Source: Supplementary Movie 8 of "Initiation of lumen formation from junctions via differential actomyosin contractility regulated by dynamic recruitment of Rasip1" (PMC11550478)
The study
The authors film living, anaesthetised zebrafish embryos while the dorsal longitudinal anastomotic vessel (DLAV) forms. There, endothelial cells join, and membrane facing the future lumen (the apical compartment) is set up, bordered by cell-cell junctions. They ask what Rasip1, a vascular regulator of Rho GTPases, does in this process.

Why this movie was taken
It is one of a set comparing the junction protein Cdh5 (VE-cadherin) in wild-type embryos and rasip1 mutants. This one is a rasip1 (ubs28) mutant, filmed from 32 hours post-fertilisation. The only marker is Cdh5-Venus, a fluorescent Cdh5 reporter, shown in greyscale: brighter means more Cdh5. Single panel; confocal z-stacks shown as flattened projections. The printed clock runs from 0 to 2736 s (about 46 min), with roughly 36 to 38 s between distinct frames. No scale bar is visible.

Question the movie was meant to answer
Where is Cdh5 found at the junctional boundary and in the area it encloses, and how, if at all, does its distribution change over time in this mutant?

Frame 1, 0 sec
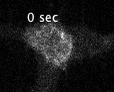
Where sprouts from neighbouring segments meet above the neural tube, endothelial cells join to build the DLAV. The faint arms running along the future vessel to either side, and a third running away below, probably the intersegmental sprout, fit such a junction between cells. VE-cadherin molecules on apposed cells bind each other across the contact and couple to actin through catenins. In wild-type anastomosis, known from other work, a first adhesion spot opens into a ring: Cdh5 concentrates at the rim, while the enclosed membrane loses junctional protein, becomes apical and later faces the lumen. Rasip1, acting with Rap1 and the RhoGAP Arhgap29, restrains Rho-driven contractility at such sites. The movie asks whether Cdh5 still sorts to the rim without Rasip1.

At the start, this mutant contact has a boundary but is poorly sorted. Cdh5 is enriched along one side of the rim, with one strong cluster and weaker patches at the lower edge, while the opposite side is hardly distinct. Grainy Cdh5 also fills the enclosed area, well above the level in the arms, with only a slightly dimmer centre. That suggests incomplete clearance from the prospective apical membrane, although flattening the stack could add signal from membrane above or below, and one frame cannot separate delay from failure.

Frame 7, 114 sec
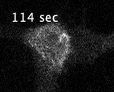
The contact is remodelling its junction within two minutes, but without clearing Cdh5 from the membrane it encloses. The compact Cdh5 cluster on the stronger side of the rim first broadens into a patch, then resolves into a hook: one limb follows the rim and the other turns into the enclosed area. The rim on that side also draws slightly inward, and the whole contact tapers toward the sprout below. This is too fast to need newly made Cdh5. More likely, existing cadherin is being regrouped as actomyosin pulls on the junction, which would fit poorly restrained Rho activity without Rasip1, though tension is not measured here. The hook could be a junction folding inward or a small local loop, or a tilted junction flattened by projection.

Grainy Cdh5 still fills most of the enclosed area, and the dimmer centre has not clearly grown. Cdh5 can therefore cluster at the boundary in this mutant, while its removal from the prospective apical membrane shows no clear progress so far.

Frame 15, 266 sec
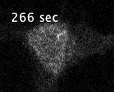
The junction is losing what little Cdh5 sorting it had. The hook rounds into an arch enclosing a small dim pocket, fills into a patch, and by 228 s has narrowed to a short bar running inward from the upper rim, slightly forked at its inner end by 266 s. In other work on rasip1 mutants, excess myosin in the apical compartment pulls junctional material inward from the boundary (PMC11564304), and a bar of Cdh5 reaching from the rim into the enclosed membrane fits that. A small junctional loop that closed, or a tilting junction seen in projection, could look similar.

Meanwhile the rim below the bar loses its sharp Cdh5 line, and faint Cdh5 blurs outward there toward the neighbouring arm. The opposite corner pulls in slightly. The enclosed membrane remains filled with grainy Cdh5, and its dim centre is less distinct, so boundary and interior now look alike. Cadherin is being rearranged without net clearance, which fits an unstable junctional cortex without Rasip1, although a slight focus change could also soften the rim.

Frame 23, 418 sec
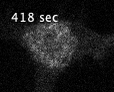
The contact is spreading and rounding up as its concentrated Cdh5 cluster weakens. The tapered end toward the sprout below shortens and blunts, mostly by 380 s, while the contact widens toward both neighbouring arms, giving a broad, rounded patch by 418 s. The Cdh5 bar keeps its place but shortens and dims from 342 s, leaving a faint remnant by 418 s, probably as clustered cadherin loses its anchorage or spreads through the membrane, though endocytosis or a move out of focus is possible. Rounding suggests that pull from the sprout eased or tension evened out around the rim; rotation of the contact could look similar.

The outward blur I read earlier as lost sorting now looks more like the start of this expansion, since that zone has joined the contact. Cdh5 forms a loose, grainy peripheral band around a slightly dimmer centre, with a small dark pocket near the upper rim. That hints at modest sorting, but much Cdh5 remains inside and no sharp junctional ring has formed.

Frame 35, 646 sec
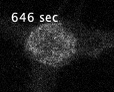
The contact is settling into a smooth, rounded outline, and its Cdh5 shows a slight bias toward the rim without forming a sharp junction. The corner facing one neighbouring arm blunts gradually, mostly after 494 s, and the flank above it fills out. Such slow smoothing probably means tension around the boundary has evened out, though a turning contact could look the same.

The small dark pocket near the upper rim is gone by 494 s as Cdh5 grains fill it, so it was not the start of stable clearance. From 570 s a broader, looser peripheral band surrounds a dimmer centre, which widens to 646 s. That may be weak sorting, but membrane curving down at the edge would also brighten a flattened projection, and Cdh5 inside still far exceeds that in the arms.

The remnant of the bar never disappears: it rounds into a compact Cdh5 focus, brightens at 494 s, then shifts slightly inward and fades to a weak spot by 646 s. Some cadherin therefore stays clustered within the presumptive apical membrane for several minutes after leaving the rim, although an internal vesicle is possible.

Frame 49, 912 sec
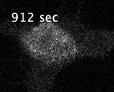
The contact is being pulled out of its rounded shape, so the settling I described earlier was only a pause. Its outline turns angular by 722 s, with a corner pointing toward one neighbouring arm, and by 912 s it is skewed, with opposite corners drawn toward the two arms. Uneven pull through the joined cells, or uneven cortical contractility, probably causes this, though tilting of the contact could contribute.

Cdh5 briefly sorts better to the boundary. Around 760 to 798 s a thin, nearly continuous line follows much of the rim, then breaks into patches and is blurred at the stretched corner by 912 s. Mutant cells can therefore assemble a linear junction segment but apparently do not hold it, unless focus drift softened the line.

The enclosed membrane remains grainy with Cdh5, and its dim centre shows no lasting growth. The inner focus is gone by 684 s, arguing against a stable internal cluster. Rim enrichment comes and goes without matching clearance of the presumptive apical membrane.

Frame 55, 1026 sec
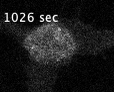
The contact recoils from its skewed shape, so the pull I inferred at 912 s was transient. The stretched corner toward one neighbouring arm draws back, mostly between 950 and 988 s, and the outline is compact and more evenly rounded by 1026 s. Tension across the joined cells probably rises and falls over a minute or two, as pulsed actomyosin contraction would produce, although a small rotation of the contact could look similar.

Cdh5 does not build a continuous junction as the shape relaxes. On the flank beside the retracting corner, a Cdh5 patch at 950 s gives way to several small foci by 988 s and mainly one at 1026 s, so this stretch of rim stays enriched while its cadherin probably keeps regrouping. The cluster on the opposite flank has faded, and a new focus appears higher on that side. The dimmer centre almost vanishes from 950 s, so the weak clearance seen earlier has reversed, probably because the smaller contact crowds the same Cdh5 together, though slightly softer focus could also fill it in.

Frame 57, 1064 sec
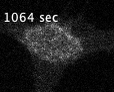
The contact stretches again within this 38 s step, so the compact shape at 1026 s was only a brief relaxation. Its outline becomes skewed much as at 912 s, with one corner drawn out toward a neighbouring arm and the opposite upper corner sharpening toward the other, and its visible area grows by about a tenth. The sprout below jumps sideways in the same step by about a quarter of its own width, far more than between other frames, so movement or tilting of the tissue probably accounts for much of this change. Fluctuating actomyosin tension could contribute, but wild-type junctions in this vessel also constrict in pulses (PMC11564304), so repeated stretch and recoil would not by itself be an effect of losing Rasip1.

Cdh5 now forms a broken line along the stretched flank, running from the earlier upper focus toward the extended corner. Cadherin may be aligning or gathering along a loaded junction, though a flank turned edge-on would also look sharper. Across the contact, the strong focus on the other flank has given way to weaker grains. The enclosed membrane is suddenly dimmer but still grainy with Cdh5; with the contact spread or tilted in the same step, this cannot count as clearance.

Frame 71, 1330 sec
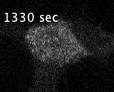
The contact stays stretched toward one neighbouring arm for more than four minutes and then lengthens further, so the minute-scale pulsing I proposed earlier is too simple a description. The loaded corner changes little until 1216 s, then draws out to a point along a straightened flank by 1330 s. The sprout also keeps the position it jumped to, so the lasting skew may record a new pose of the tissue as much as sustained tension. The opposite corner blunts and pulls in late, as if the whole contact were being drawn toward one side by the neighbouring cell or by tissue shift.

The Cdh5 line on the stretched flank is still present at 1102 s but loosens into a grainy band by 1140 s, while the skew remains. Stretch alone therefore does not hold cadherin in a linear junction; anchorage is probably weak, though focus could contribute. A small Cdh5 focus marks the blunting corner from 1292 s. A dim pocket near the upper rim at 1178 to 1216 s largely fills again by 1292 s, so clearance of the enclosed membrane again fails to last.

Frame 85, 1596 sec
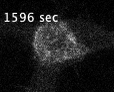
The contact is now sorting Cdh5 toward its boundary about as clearly as at any earlier point, first while it spreads and then while it contracts. Its area peaks at 1444 s and falls by about an eighth by 1596 s. The straightened flank beside the loaded corner bends inward by 1368 to 1406 s, and Cdh5 then gathers there, as a patch at 1482 s and a strong short cluster by 1596 s. The opposite side draws in gradually and rounds up, carrying a thin curved Cdh5 line by 1596 s, while the edge nearest the sprout brightens from 1558 s. A contracting cortex probably shortens the rim and crowds cadherin along it, though membrane turning edge-on could add to this.

The enclosed membrane dims from 1368 to 1444 s as the contact spreads, which could be simple dilution. It stays dim as the contact shrinks again and the rim brightens, which favours some real transfer away from the centre, so my view that clearance makes no progress was too strong. Clearance remains incomplete: grains and a faint short strand persist inside, and the rim is still patchy. Rasip1 loss therefore seems to delay or destabilise sorting rather than abolish it, if this pattern holds.

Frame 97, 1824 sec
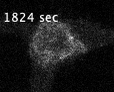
The contact keeps its partly cleared centre but cannot keep its whole boundary sharp, so Cdh5 sorting now differs from one side to the other. On the flank beside the loaded corner, the short Cdh5 cluster compacts into a bright focus by 1672 s. It persists, weaker by 1824 s, while Cdh5 extends from it toward the corner. This is the most durable cluster so far, probably cadherin held together by local actin anchorage or junction shortening. On the opposite side, the thin curved line is already patchy by 1634 s; that rim blurs and bulges outward from 1786 s, ending the shrinkage I described. Relaxing cortical tension could do this, as could tilting of the contact.

The dim zone stays beside the focus flank, with Cdh5 bordering it along the edge nearest the sprout by 1824 s. Its survival over several minutes supports delayed, local clearance, but grainy Cdh5 still fills the rest of the enclosed membrane, and no closed ring has formed.

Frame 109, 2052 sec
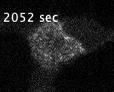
The contact keeps its longest-lasting junction site, on the flank beside the loaded corner, and extends a line from it, but the rest of its boundary sharpens only briefly. At 1862 s thin Cdh5 lines outline most of the rim around a dimmer, still grainy interior, close to the ring that normal sorting would give. By 1900 s the opposite rim is diffuse again, so the ring is either unstable or was only briefly in focus.

The bright focus persists throughout. From 1976 s Cdh5 extends from it toward the loaded corner, and by 2052 s a patchy line runs along the whole flank, which is notched at the focus. Cadherin anchored there probably seeds or holds a junction under tension, though an edge-on flank would also look sharper. The opposite side turns angular by 2014 s, suggesting renewed pull toward that arm.

The dim zone beside the focus narrows at 1976 s but recovers by 2014 s, and its Cdh5 level stays about constant to 2052 s. Partial clearance is therefore being held rather than advanced: it has now lasted about ten minutes, yet grains still occupy the rest of the enclosed membrane.

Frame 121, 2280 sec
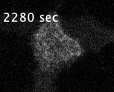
The contact reaches its best Cdh5 sorting so far and then loses it within about three minutes. Cdh5 at the flank focus compacts and brightens at 2090 s, as the line along that flank breaks up, then weakens from 2128 s and is no longer distinct at 2204 s. A softer patch appears nearby at 2242 s and has loosened by 2280 s. The site held Cdh5 for about ten minutes, so cadherin probably gathers there repeatedly without lasting anchorage, although focus drift could contribute.

From 2090 to 2166 s, Cdh5 forms a loose peripheral band, including patches near the sprout, around a dim centre that is broadest and deepest at 2128 s. Grains begin to refill that centre at 2204 s and largely fill it by 2280 s, so even this sorting is reversed.

The loaded corner stays pointed through 2204 s, then blunts by 2242 s, and the opposite side draws in. The end away from the sprout narrows steadily from about 2166 s, while the other end extends toward the sprout. Pull along the DLAV probably eased relative to pull along the sprout axis, though tilting could also narrow the outline.

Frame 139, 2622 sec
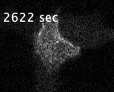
The contact is rebuilding junction along its boundary while it shrinks and the Cdh5 inside it becomes more concentrated, so rim assembly is not bringing apical clearance. The loaded corner sharpens again by 2318 s, so the easing of pull along the DLAV that I inferred at 2280 s was brief. Cdh5 returns to the adjoining flank patchily from 2356 s and as a thin line by 2546 s, when the flank folds inward around a bright focus. This flank therefore loses and regains junction, perhaps because cadherin gathers where tension is highest.

The end away from the sprout keeps narrowing and becomes a parallel-sided neck by 2508 to 2546 s; by 2622 s thin Cdh5 lines follow both its sides. The visible body of the contact loses about a sixth of its area, and its interior brightens by about the same fraction, as if much the same cadherin were being crowded into less membrane. A contracting cortex could do this and also sharpen the edges, although membrane turning edge-on would look similar. The focus, now weaker, lies just inside the notch. A small dim zone returns beside the folded flank from 2546 s, but the rim nearest the sprout remains diffuse and no closed ring forms.

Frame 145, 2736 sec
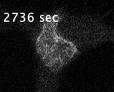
The contact ends the movie with Cdh5 enriched along much of its upper boundary but not cleared from the membrane it encloses. The neck narrows further and persists, so cortical contraction there is probably sustained. At its base, on the side away from the loaded corner, Cdh5 gathers into a bright cluster at 2660 s, then spreads into a thin line down that side by 2698 to 2736 s. On the opposite flank, the inner focus brightens from 2660 to 2698 s while still lying just inside the notch, then merges with the rim there by 2736 s, as if its cadherin joined the junction, though projection could align separate structures. The flank line is patchy at 2698 s but curves around the blunted corner by 2736 s.

The small dim zone beside this flank persists, which suggests local sorting next to the strongest junction. Yet the sprout-facing rim stays diffuse, and the interior as a whole is brighter with Cdh5 than it was ten minutes ago. Across 46 minutes, this mutant contact repeatedly sorts Cdh5 partially, without stabilising a closed ring or cleared apical compartment.

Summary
Endothelial cells meeting in the DLAV form an adhesive contact through Cdh5. In normal anastomosis, known from other work, Cdh5 concentrates into a junctional ring around membrane that becomes apical (PMC8380458). In this rasip1 mutant, the contact starts with Cdh5 enriched on one side of its rim and grainy Cdh5 across the interior (0 s). A Cdh5 cluster on that rim becomes a hook, then a bar reaching inward (114 to 266 s), whose remnant stays inside as a focus until about 608 s. The contact rounds up by 646 s with only a weak peripheral bias, then skews, recoils and skews again (912 to 1064 s), the last time as the sprout itself jumps sideways. The centre partly clears from about 1444 s, thin lines briefly outline most of the rim near 1862 s, and sorting is best at 2090 to 2166 s, but Cdh5 largely refills the centre by 2280 s. The end away from the sprout narrows from about 2166 s into a neck by 2508 s. As the visible contact shrinks by about a fifth from 2204 s, Cdh5 lines the neck and adjoining flank while the interior brightens. Other work finds myosin enriched in the apical compartment of rasip1 mutants, pulling junctional material inward (PMC11564304), but this movie measures neither Rho activity, myosin nor tension.

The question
Cdh5 lies both at the boundary and throughout the enclosed area. It changes continually: rim segments form and disperse, and dim zones open and refill, without a lasting closed ring or cleared centre. Frames at 0 and 646 s show the filled interior, 1102 and 2052 s the one-sided rim enrichment, 2128 s the clearest centre, and 2736 s the best-defined late boundary, with Cdh5 still inside. Rim Cdh5 here never exceeds the centre by more than about a third to a half, whereas the wild-type contact in the companion movie keeps a continuous rim, mostly 1.5 to 1.9 times its interior, for 48 minutes. The movie answers clearly that interior Cdh5 persists, but only partly how it is distributed. Flattened stacks can mix membrane at different depths, no apical marker confirms the compartment, and one mutant contact beside one wild-type contact cannot establish Rasip1's role; in earlier work about half of mutant anastomoses kept Cdh5 inside the ring (PMC8380458).

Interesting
1. Junction segments recur on the flank facing one neighbouring arm (1064 to 1102, 2052 and 2736 s), and one focus there lasts about ten minutes (1482 to 2090 s). Cadherin may gather where the cells pull hardest, although an edge-on flank would also look sharper and tissue movement coincides with the first case. Confidence: moderate for recurrence, low for tension. Laser cuts at this flank, with actin and myosin reporters, would test it.

2. The enclosed membrane loses Cdh5 locally for about twelve minutes, then regains it (partial clearing from 1444 to 2204 s, largely filled by 2280 s). Refilling begins as the contact starts to shrink, so crowding of the same cadherin may add to any return by diffusion, recycling or inward pulling of junction; focus changes are another alternative. Confidence: moderate for the sequence, low for the cause. Photoconverting rim Cdh5, alongside a membrane marker and blocked endocytosis, would trace its return.

3. The end away from the sprout narrows progressively from about 2166 s, and the neck lasts from 2508 s to the end, whereas earlier shape changes mostly reversed. It could be sustained cortical contraction or the contact elongating as cells rearrange; tilting is possible. Confidence: moderate for the shape, low for the cause. Three-dimensional reconstruction with single-cell labels and acute Rho-kinase inhibition would separate these.

